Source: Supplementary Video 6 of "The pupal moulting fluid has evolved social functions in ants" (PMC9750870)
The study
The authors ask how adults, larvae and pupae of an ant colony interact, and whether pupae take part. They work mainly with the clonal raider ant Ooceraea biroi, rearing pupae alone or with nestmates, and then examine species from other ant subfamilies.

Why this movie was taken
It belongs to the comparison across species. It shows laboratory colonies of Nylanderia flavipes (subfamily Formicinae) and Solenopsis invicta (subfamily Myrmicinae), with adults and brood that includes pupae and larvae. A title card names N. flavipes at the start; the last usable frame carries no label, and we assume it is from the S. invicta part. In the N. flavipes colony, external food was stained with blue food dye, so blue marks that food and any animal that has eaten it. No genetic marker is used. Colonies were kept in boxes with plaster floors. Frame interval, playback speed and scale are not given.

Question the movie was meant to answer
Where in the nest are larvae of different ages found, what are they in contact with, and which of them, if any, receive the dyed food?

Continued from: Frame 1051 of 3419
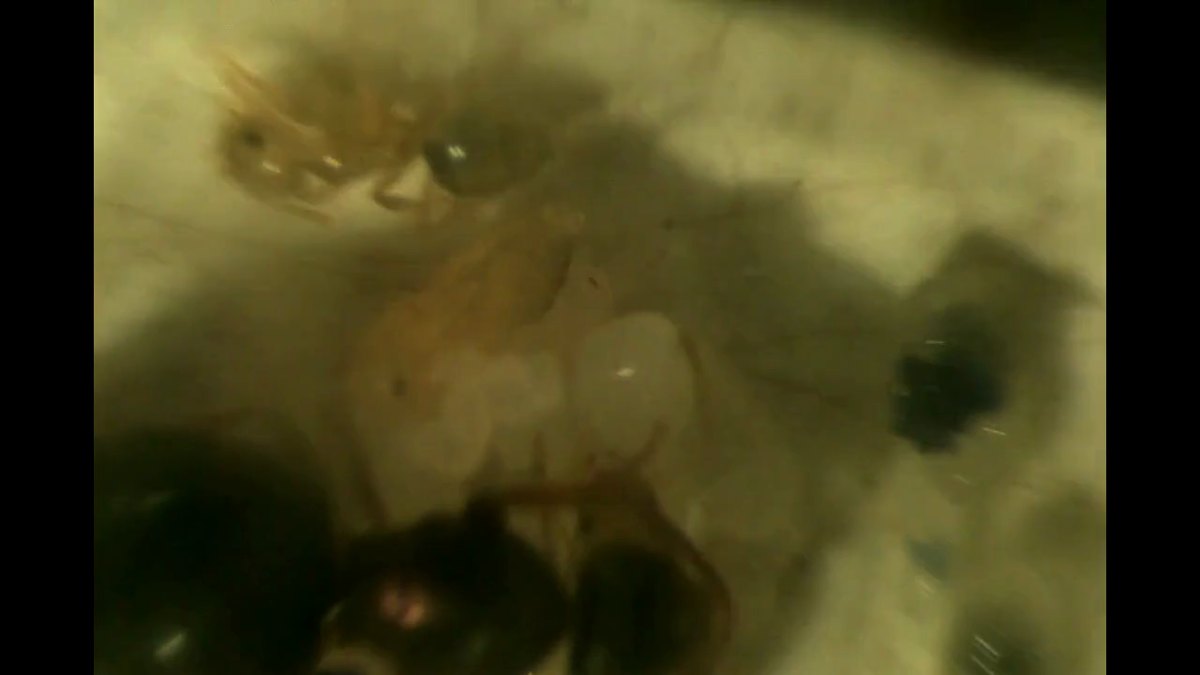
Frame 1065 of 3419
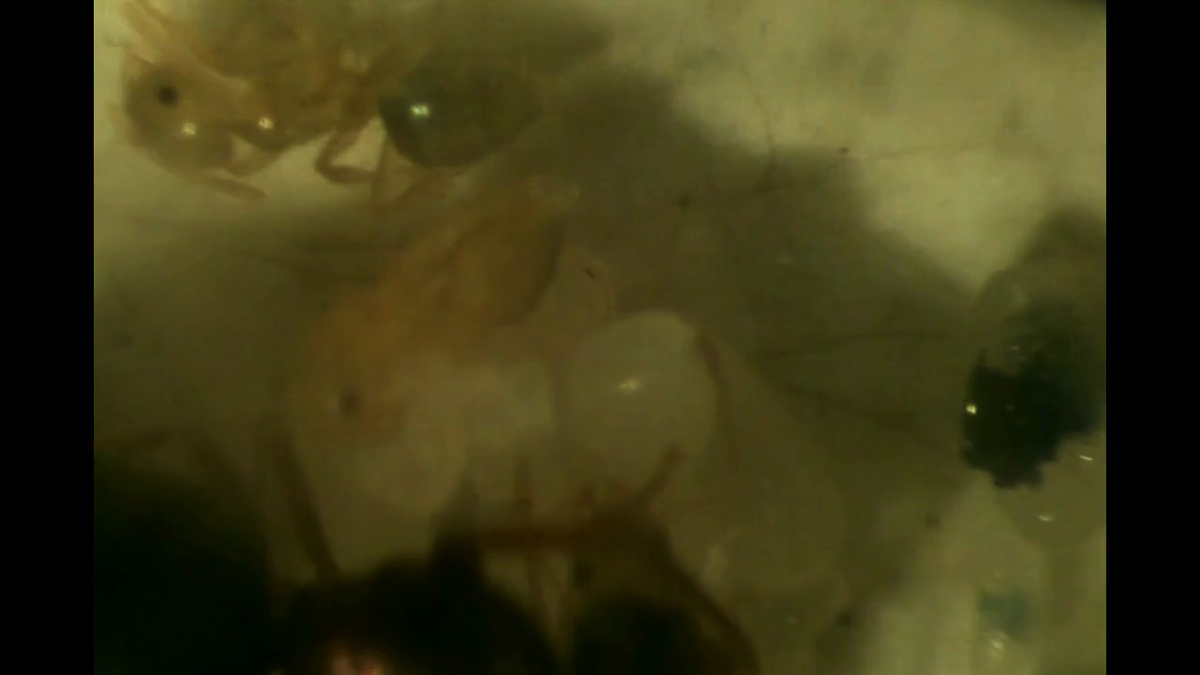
The colony is still at rest, so what this interval adds is better evidence about what the dyed bodies are. The largest dyed body outside the pile now looks like solid food lying on a larva. As focus sharpens, the dyed mass shows broken, stepped edges and a thin projecting spur that no gut would have, while a smooth, translucent margin appears beside it and a clear rounded end lies on its other side. Softer dark shading inside the translucent part could be food already swallowed into the closed midgut, or only the piece seen through the body. No head or gut movement shows, so feeding itself is not demonstrated.

In the pile, the larvae against the pupa remain whitish. The speck on the small body beside the pupa persists as a short dark mark within a rounded outline, which could be larval mouthparts, though drinking is not visible. A faint, larger pale body past the rounded larva may be another undyed larva, so size alone may not predict dye.

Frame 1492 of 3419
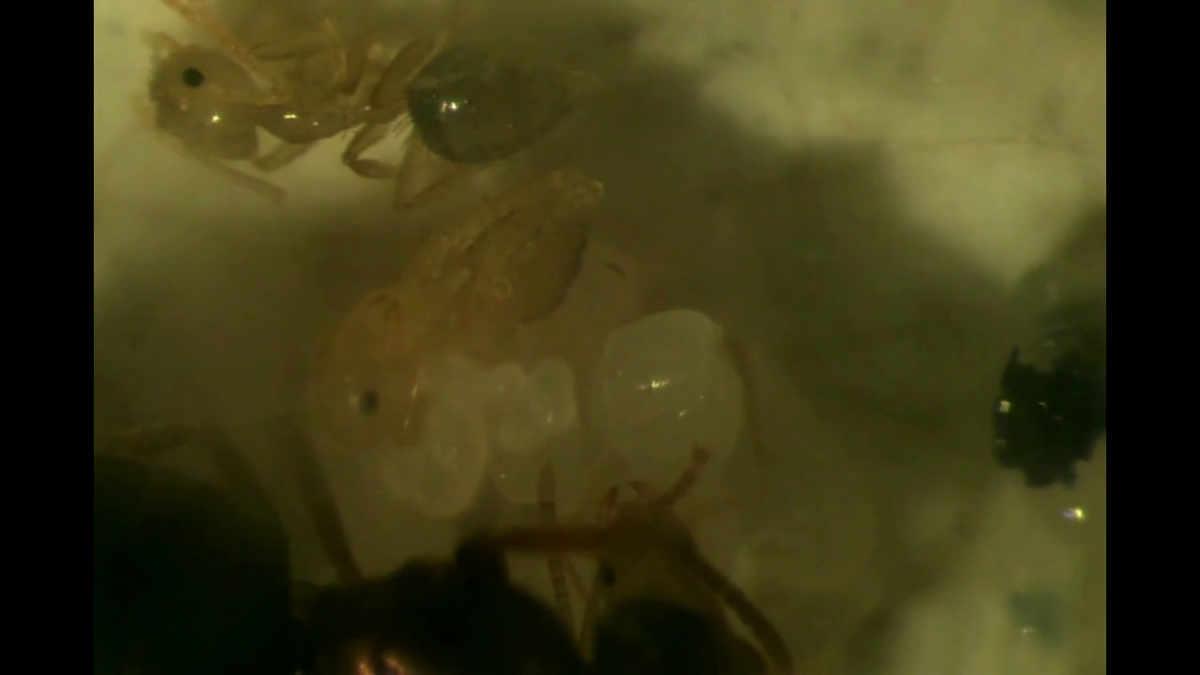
The colony keeps its split between roaming workers and a settled brood core. A dark worker enters from the food side, pauses near the callow's gaster and goes back; one then comes along the same route, possibly the same ant, and stands over the callow with its head above the callow's head for a while before leaving. It is probably inspecting or grooming this young adult, which afterwards has shifted its legs, though blur hides any mouth contact. The worker does not stop at the brood. Over the pile, an antenna, probably the queen's, twice swings outward and returns, uncovering the second eye of the nurse beneath. The nurse's head stays still, its spread mandibles against a translucent body among the young.

Focus now favours the pile, confirming an exposed pupa with folded appendages and no visible cocoon. Nothing therefore separates the young from its cuticle, so any fluid on that surface would be within reach. Several undyed bodies remain against its head, the smallest smooth enough to be eggs. The short dark arc in the pale body beside its gaster persists, which fits larval mouthparts better than loose debris, but no drinking shows.

The dyed mass keeps its jagged border, while its translucent margin has blurred, so its identity is no clearer.

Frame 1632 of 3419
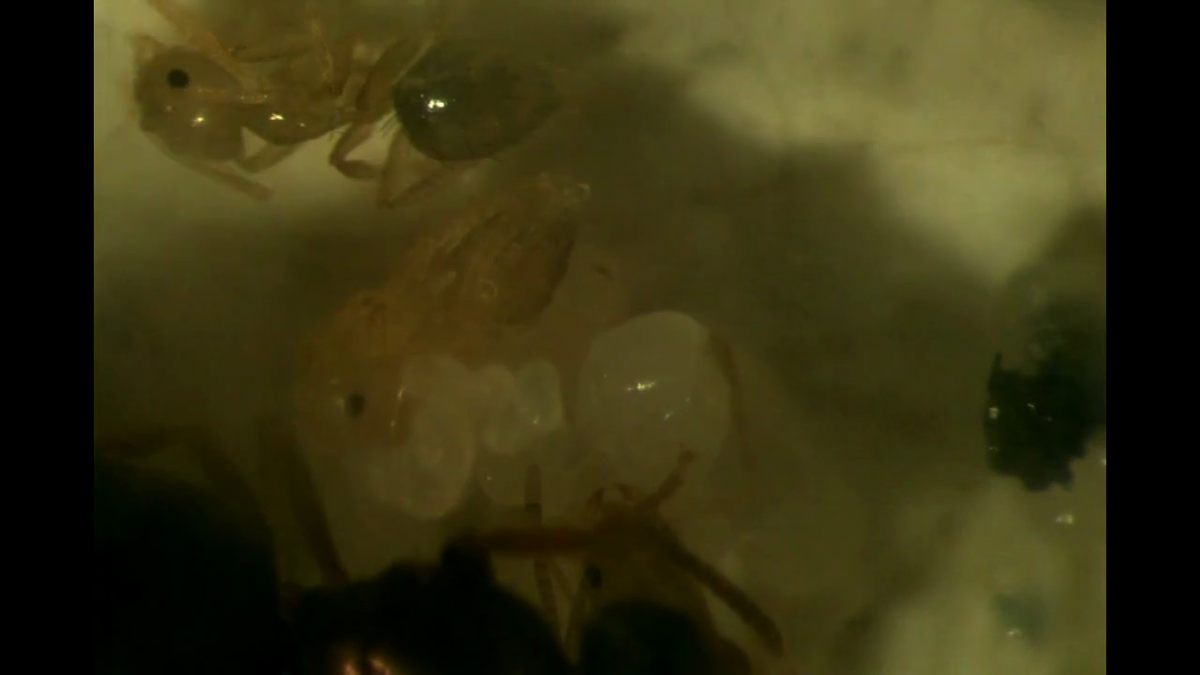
The brood core stays at rest, with the undyed young still pressed against the pupa's head and the larger rounded larva beside them still evenly whitish. All the animals shift together as the view drifts and dims, so this is not brood being carried. The only clear behaviour is a brief antennal swing above the pile: the antenna, probably the queen's, sweeps outward, then returns to about its former angle. It is probably sampling odours beside the brood.

Beneath it the nurse's head does not move. Its mandibles stay spread at the edge of the translucent young, so this is lasting mouth-to-brood contact, or nearly so, but no licking stroke, droplet or food transfer shows. The thin appendage along the rounded larva also keeps its place, as a resting leg would.

The callow keeps its pose, and the dyed mass outside the pile neither moves nor is visited. Pupal contact therefore continues, but neither drinking nor delivery of dyed food is visible.

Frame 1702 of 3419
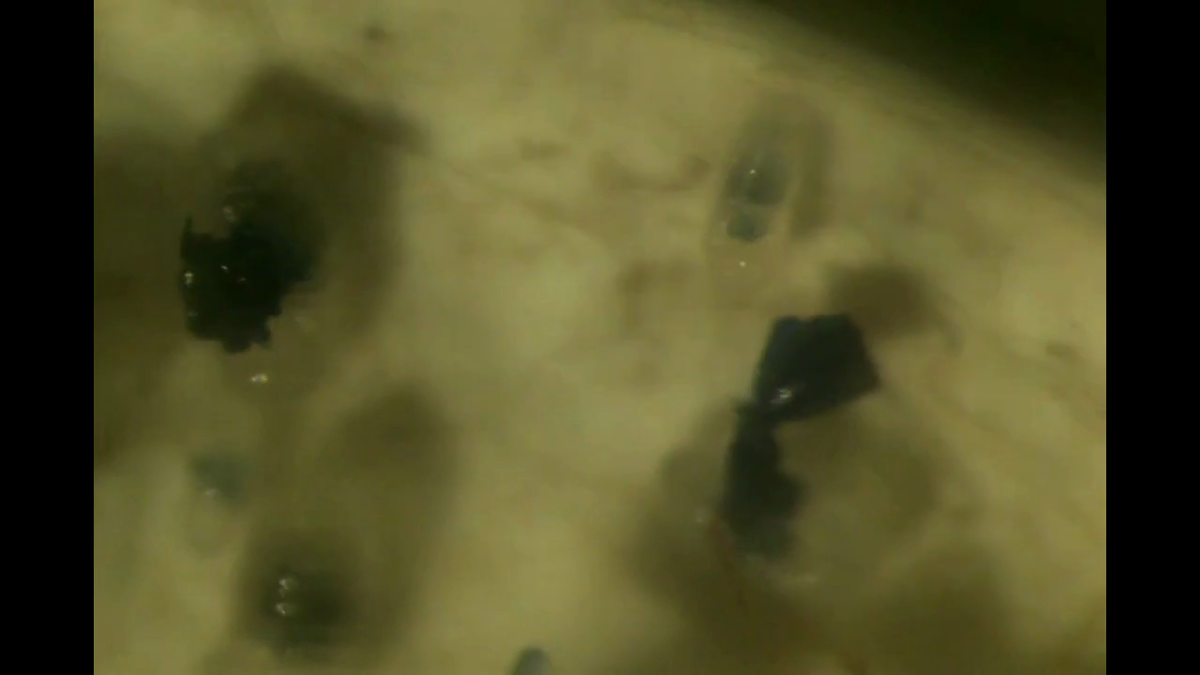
The colony's dyed food is now seen apart from the nest core because the view moves there; the queen's group and pile had not visibly changed before they left it. No worker is seen tending the dyed bodies, and none of these bodies moves on its own.

Two forms of dye can be compared. An angular, opaque piece has straight broken edges that no gut would have, so it is almost certainly solid food. It joins a ragged dyed mass lying against a large translucent, rounded body, possibly an older larva with food placed on it. In fire ants, workers lay solid pellets on the underside of last-stage larvae, which digest them there (PMC3127378). Nearer the wall, a smooth oval holds paler dye in two zones within a clear outline, better fitting swallowed food in a larval gut, though a droplet or a worker's swollen gaster is not excluded.

The ragged mass nearest the pile has the same broken edges as the solid food, which strengthens the reading of food lying on a larva.

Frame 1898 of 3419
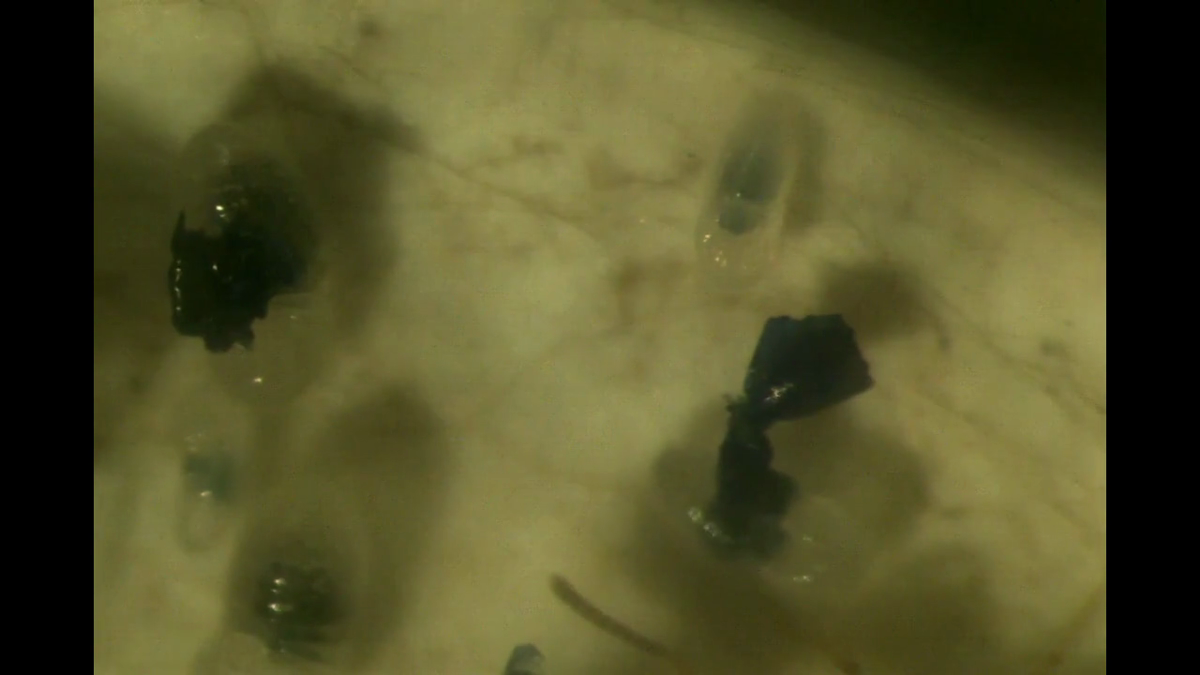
An adult is attending one of the food-bearing brood bodies, while the bodies themselves lie still. A thin appendage crosses the edge of the large translucent body early on, then withdraws. Later a blunt-tipped one, probably an antenna, reaches in beside that body and holds still. The owner stays out of view, so this may be touch and smell monitoring, but no feeding is shown.

Sharper focus supports two states of the same food. Angular or ragged pieces remain resting against large, moist bodies, consistent with solid food placed on older larvae for them to chew. In smaller, smooth ovals, softer dye lies within a clear rim, as swallowed food would in a closed midgut. Another body bears regular cross-ridged glints over its dark interior, suggesting a segmented larva.

Size does not separate the groups cleanly: at the same magnification, the smallest dyed oval is clearly smaller than the rounded undyed larva in the pile, although a thin flake lying on it could mimic gut dye. Dyed larvae thus probably lie apart from the undyed young on the pupa, though no heads or chewing are visible.

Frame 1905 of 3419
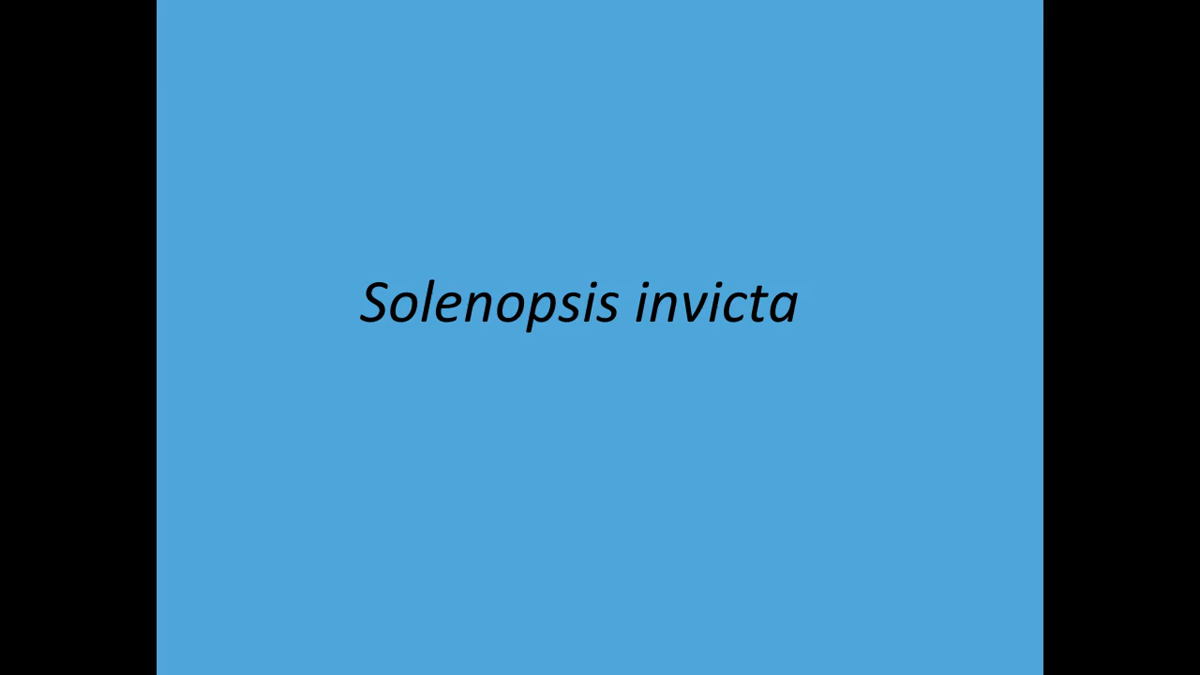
The comparison now passes to a second colony, the fire ant Solenopsis invicta, named on a title card that shows no animals and no dye signal. The N. flavipes view ends with food-bearing brood lying still and an adult's appendage beside one of them, so whether that contact led to feeding remains unknown. What that colony leaves us is a probable split by place more than by size: undyed young pressed against a pupa, and likely dyed or food-bearing larvae, several of them large, lying apart.

S. invicta belongs to Myrmicinae, whose pupae have no cocoon, so young could again touch the pupal cuticle directly. From other work, its workers share liquids by mouth but place solid food on the underside of last-stage larvae, the only stage that eats it (PMC3127378). Diet can therefore change with larval age here too. Dyed food is described only for N. flavipes, so undyed larvae in this colony would not by themselves mean unfed larvae; position and contact partner will matter more.

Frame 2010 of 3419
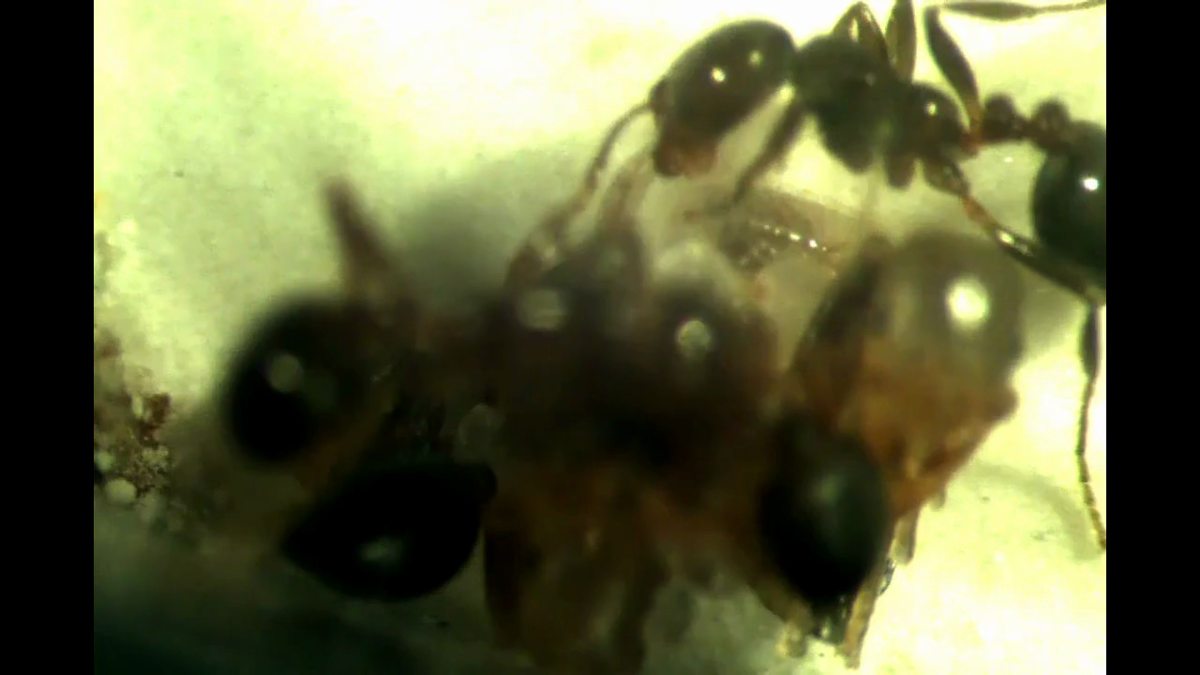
The fire ant colony comes into view as workers crowding over what is probably brood. The sharpest worker has two bead-like waist segments, petiole and postpetiole, as expected of Myrmicinae. It stands at the edge of the pile with its head lowered and an antenna reaching in, so it is probably smelling and touching what lies there. Its mouthparts meet nothing clearly, so neither feeding nor licking is shown.

At least one nestmate, reddish-brown in the body, lies over the pile above the focal plane. The other dark, rounded bodies around it could be gasters of further workers or dark late pupae. Crowding like this would let workers guard, groom and feed brood together, though resting workers could also huddle.

Between them lie pale, rounded bodies, probably larvae or pupae, and one translucent brownish patch with a row of glints that could be a segmented larva. The large tan body with a grey, translucent rounded end may be a darkening pupa or an adult with a stretched gaster. Larval age and contact with pupae therefore cannot be read yet.

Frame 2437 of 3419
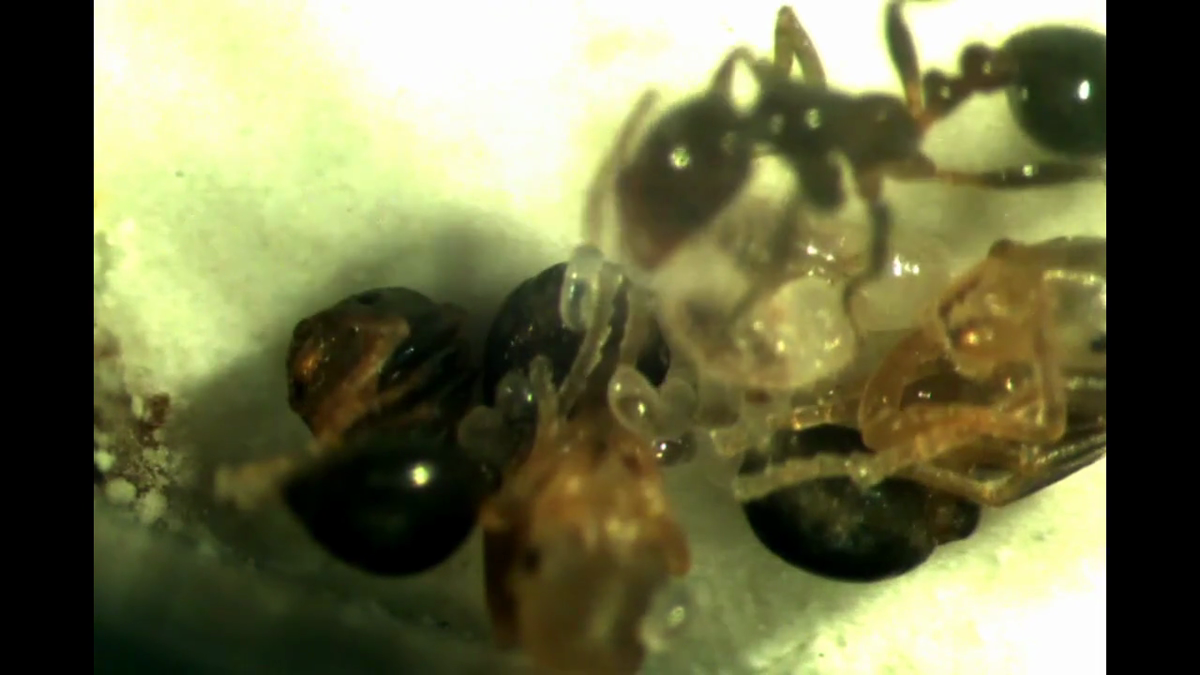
The fire ant brood is uncovered as an overlying worker walks off, revealing young larvae gathered among pupae. Several tiny, translucent, comma-shaped bodies, probably early larvae, lie against a tan pupa and its dark neighbours and stay there, so this is lasting contact. The tan pupa's cuticle is exposed, leaving any fluid on it within reach, but no drinking or droplet is visible. The smoothest small bodies could be eggs. Pale, beaded strips running from the tan pupa across a dark one look like its jointed legs or antennae.

The dark bodies that stay still are probably late pupae, since one carries folded appendages. The tan body with the grey end also has bent, folded legs, which favours a pupa. It later tilts with its legs still folded, so it was probably moved passively, though a newly emerging adult is possible.

The attending worker steps over to the dark pupa and briefly lowers its mouthparts to the small translucent body on it, an inspection or lick that leaves that body in place. It then turns its head down over larger larvae, one granular and one with a dark core, which shift beneath it, suggesting handling or licking; its mouthparts are hidden there, so feeding is unproven.

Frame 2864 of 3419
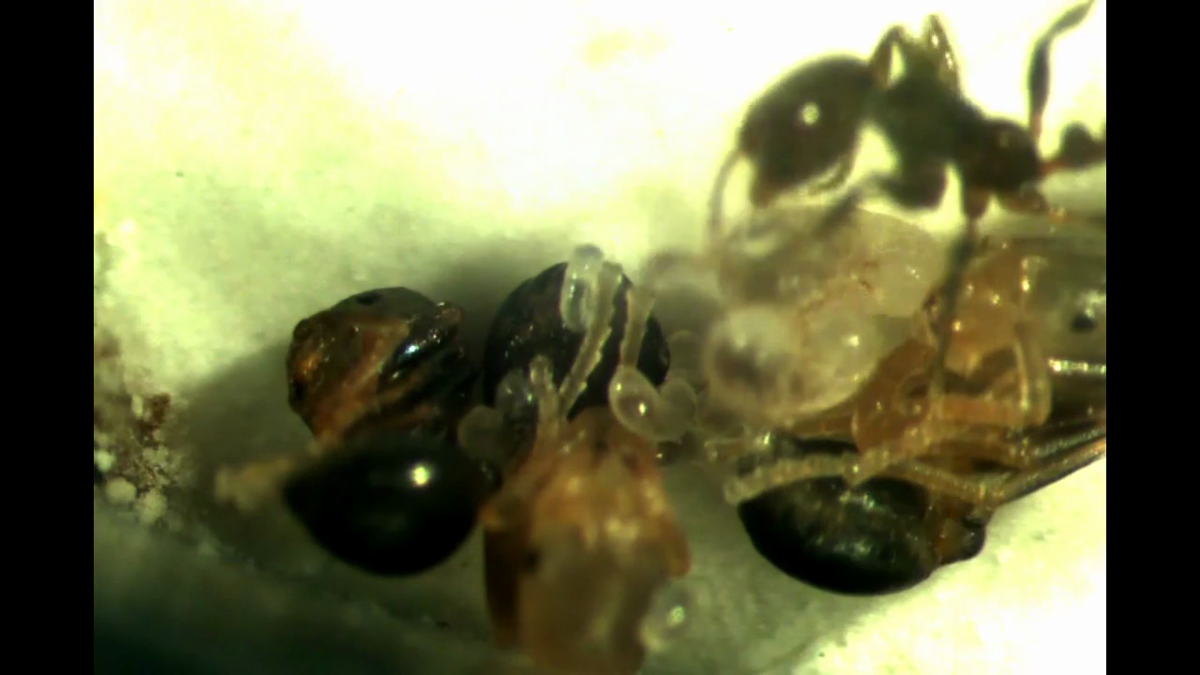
The attending worker keeps tending a clump of larger larvae while the young on the pupae stay undisturbed. Its head stays low over the clump, its antennae sweep, and its forelegs reach down among the larvae, whose bodies shift and regroup beneath it; it then lifts its head and draws back. This is probably inspection, grooming and repositioning, but hidden mouthparts leave feeding unproven.

Uncovered, the clump holds at least two larvae. They are much bulkier than the comma-shaped young, and one has a dark core that may be gut contents, although blur limits this. An antenna reaches over the neighbouring dark pupa, but the tiny larvae there and on the tan pupa keep their places, so their contact does not depend on continuous handling. No drinking is visible.

The pupae beside the clump shift slightly with legs still folded, as the worker braces on or near them. Passive displacement fits better than emergence.

